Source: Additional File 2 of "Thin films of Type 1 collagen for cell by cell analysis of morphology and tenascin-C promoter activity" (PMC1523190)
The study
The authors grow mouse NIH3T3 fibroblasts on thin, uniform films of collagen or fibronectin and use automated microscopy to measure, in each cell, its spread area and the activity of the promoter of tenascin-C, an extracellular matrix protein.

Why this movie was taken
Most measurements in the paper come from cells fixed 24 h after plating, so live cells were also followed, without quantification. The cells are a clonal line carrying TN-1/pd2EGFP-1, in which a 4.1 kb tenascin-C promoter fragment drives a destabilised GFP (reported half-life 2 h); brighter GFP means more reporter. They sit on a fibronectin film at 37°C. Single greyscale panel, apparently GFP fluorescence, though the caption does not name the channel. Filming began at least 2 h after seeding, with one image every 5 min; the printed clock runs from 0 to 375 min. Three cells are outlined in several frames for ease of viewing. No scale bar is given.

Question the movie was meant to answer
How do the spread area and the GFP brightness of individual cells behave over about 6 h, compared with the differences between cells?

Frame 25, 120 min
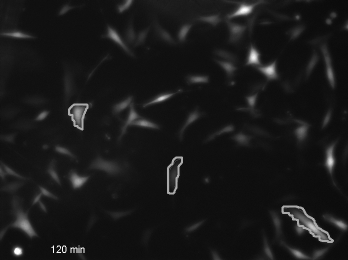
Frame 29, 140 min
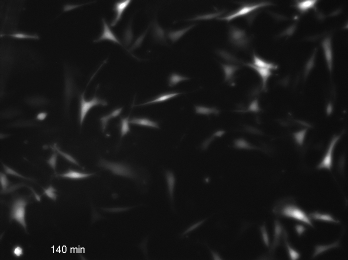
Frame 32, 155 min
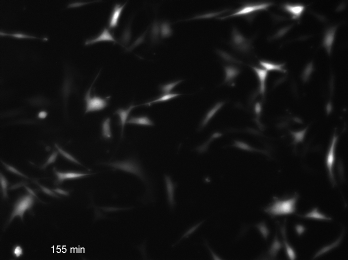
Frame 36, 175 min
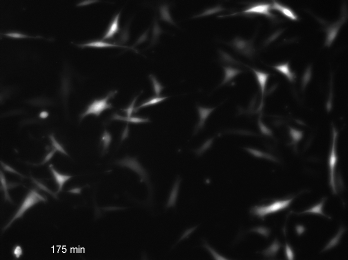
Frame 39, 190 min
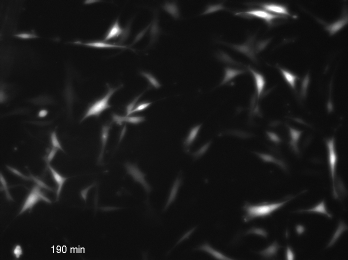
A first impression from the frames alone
Rounded cells seem to miss the population-wide GFP rise, so one apparent brightness control may be a cell that lost its spread shape. Seen in frames: the lower-right round body is a small triangular cell in the early close-ups (about 75-95 min). It becomes a smooth sphere at the same place by about 135-150 min and stays round to the end. The left sphere was a spindle until about 115 min. Neither brightens visibly while spread cells brighten towards 225 min, and the notes call the left sphere's GFP steady. The notes also cite an immobile round body as a non-brightening lamp control; if it is this one, it was not inert debris. Established: adhesion and actin tension can promote tenascin-C transcription. Inference: reporter gain may require a spread, tensioned state. Steady GFP over more than one 2 h half-life in a cell that later re-spreads would need continuing synthesis or slowed degradation. Only two cells, and either could be unhealthy.

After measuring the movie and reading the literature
Two rounded cells behave differently from each other
Of two long-rounded fibroblasts, one dimmed while its neighbours brightened, but the other gained reporter signal as it rounded and rose slightly more while round, so two cells cannot show whether losing spread shape stops the tenascin-C reporter.

The first reader proposed that rounded fibroblasts miss the field-wide rise in tenascin-C reporter, and that a body taken as a brightness control is a cell. The second point holds. The first holds in one of two rounded cells, and the tests that could settle its cause (viability dye, red reference protein, cells held round) cannot be run here.

The right-hand body begins as a small wedge, then a triangle, and becomes a smooth disc by frames 28-30. It does not brighten: between frames 30 and 46 it falls to 0.81x while the field rises 1.25x. It is therefore a poor lamp control. A separate speck and spot are steady to about frame 37, so the rise to that point is not lamp gain. They then vanish, leaving later frames, and the shared late fall, uncontrolled.

The left sphere differs. Its signal goes up 1.98x as it contracts from spindle to sphere over frames 22-34 (1.7x in the largest aperture; field 1.21x), peaks with the field near frame 48 and fades with it. It re-spreads in frames 73-76, so it is alive.

Some measurements favour the first reader. Once fully round, the left cell gains only 1.05-1.16x, and one wide-aperture reading shows no gain. Both rounded cells then lie below the median of the other tracked objects (1.30x over frames 30-46). The rank test gives p = 0.08-0.17 in four windows. Yet 7 of 17 other objects rise no more than the left cell, though only 1 rises no more than the right. Elongation does not predict change; area shows a weak trend in one of five windows. The comparison set omits saturated cells and may contain exchanged identities.

A third cell warns about optics. At upper right a bright cell blebs and rounds at frame 57, and its signal jumps about 1.25x in 5 min, although saturated. From frame 69 it fades with a 15 min half-time, as a leaking dead cell would. So part of the left cell's gain may come from rounding itself, which would remove it as evidence against the first reader. The right cell shows no such leak, so is probably intact. Its 205-291 min decay is slower than the reported 2 h half-life, but no half-life was measured.

All six figures show fixed cells. Figure 6C already shows no significant link of area and reporter per cell on fibronectin, and the paper treats the movie without quantification. Shape control of other genes is known. The best reading is heterogeneity, with two rounded cells that disagree and a moderate shape effect not excluded.

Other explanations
1. Rounding reduces reporter gain (the first reader's inference). For: the right cell; 2 of 2 rounded cells below the median while round (p 0.08-0.17); weak area trend (rho 0.43, p 0.07). If the left cell's gain on rounding is optical, that gain does not count against this rival. Against: the left cell still rises 1.05-1.16x while round and its peak and fall match the field; no relation with elongation. The strong form (no gain when round) fails in 1 of 2. Weak form about 20%.
2. The right cell is dying or arrested but intact, its decay being turnover plus bleaching. For: immobile, monotonic dimming. Against: 205-291 min is slower than the reported 2 h, so synthesis continued or degradation slowed; no fast leak. About 35%, and compatible with the best explanation.
3. The left cell's gain on rounding is mainly optical (focus, height above the gold-coated film, aperture capture). For: coincidence with rounding; upper-right 1.25x jump; partial loss on re-spreading (r8 3,881 to 2,630; ellipse only 4,227 to 3,632). Against: 1.7x survives the largest aperture. About 55% that it contributes a large part.
4. Lamp or gain change makes the rise. Excluded to about frame 37 by the fixed speck and spot; after that untested, and bleaching remains open for the late fall. About 5% for the rise.

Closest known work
Nearest: PMC1523190 (source; opened in part). Same cells and reporter; no tight per-cell link of area and GFP at 24 h. Left as new: only two live traces of cells that round, which do not agree.
PMC3858353 (opened, passages): NMuMG cells kept small on 400 um2 fibronectin islands do not raise alpha-SMA with TGF-beta1; its abstract attributes shape control of cytoskeletal genes to MRTF-A localisation. Same idea, but another gene, cell type and 48 h scale.
PMC3933235 (not opened, abstract opening): Mkl1 induces tenascin-C in mammary cells; a mechanistic lead only.
PMC4326925 (not opened, abstract opening): reduced spreading of dermal fibroblasts raises MMP-1; other gene.
PMC8720079 (opened, passages): membrane permeabilisation in apoptosis-driven secondary necrosis, by dextrans; background for the upper-right cell, different reporter.
Searches for later single-cell GFP studies by this group found none in this collection; that does not show that none exist.

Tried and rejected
Peak brightness (confounded by contraction; replaced by sums in several apertures). Right-cell readings in frames 14-28 (contaminated by the bright outlined neighbour). Outlined frames 1, 13, 25, 37, 49, 61, 76 dropped from tracks and field curve. Search for other long-round bodies: besides the two cells, only the fixed spot and speck and larger or short-lived compact objects. An early bright rounded body (frames 2-13) as a second calibration of rounding: unusable, saturated and the peak jumped between objects. Elongation: no relation in five windows; area: weak in one of five. Limits of the null set: objects with 8 or more near-saturated pixels are excluded, so the brightest cells are missing, and the overlay shows two pairs close together by frame 46 (6 and 15, 10 and 16) where identity may be exchanged.

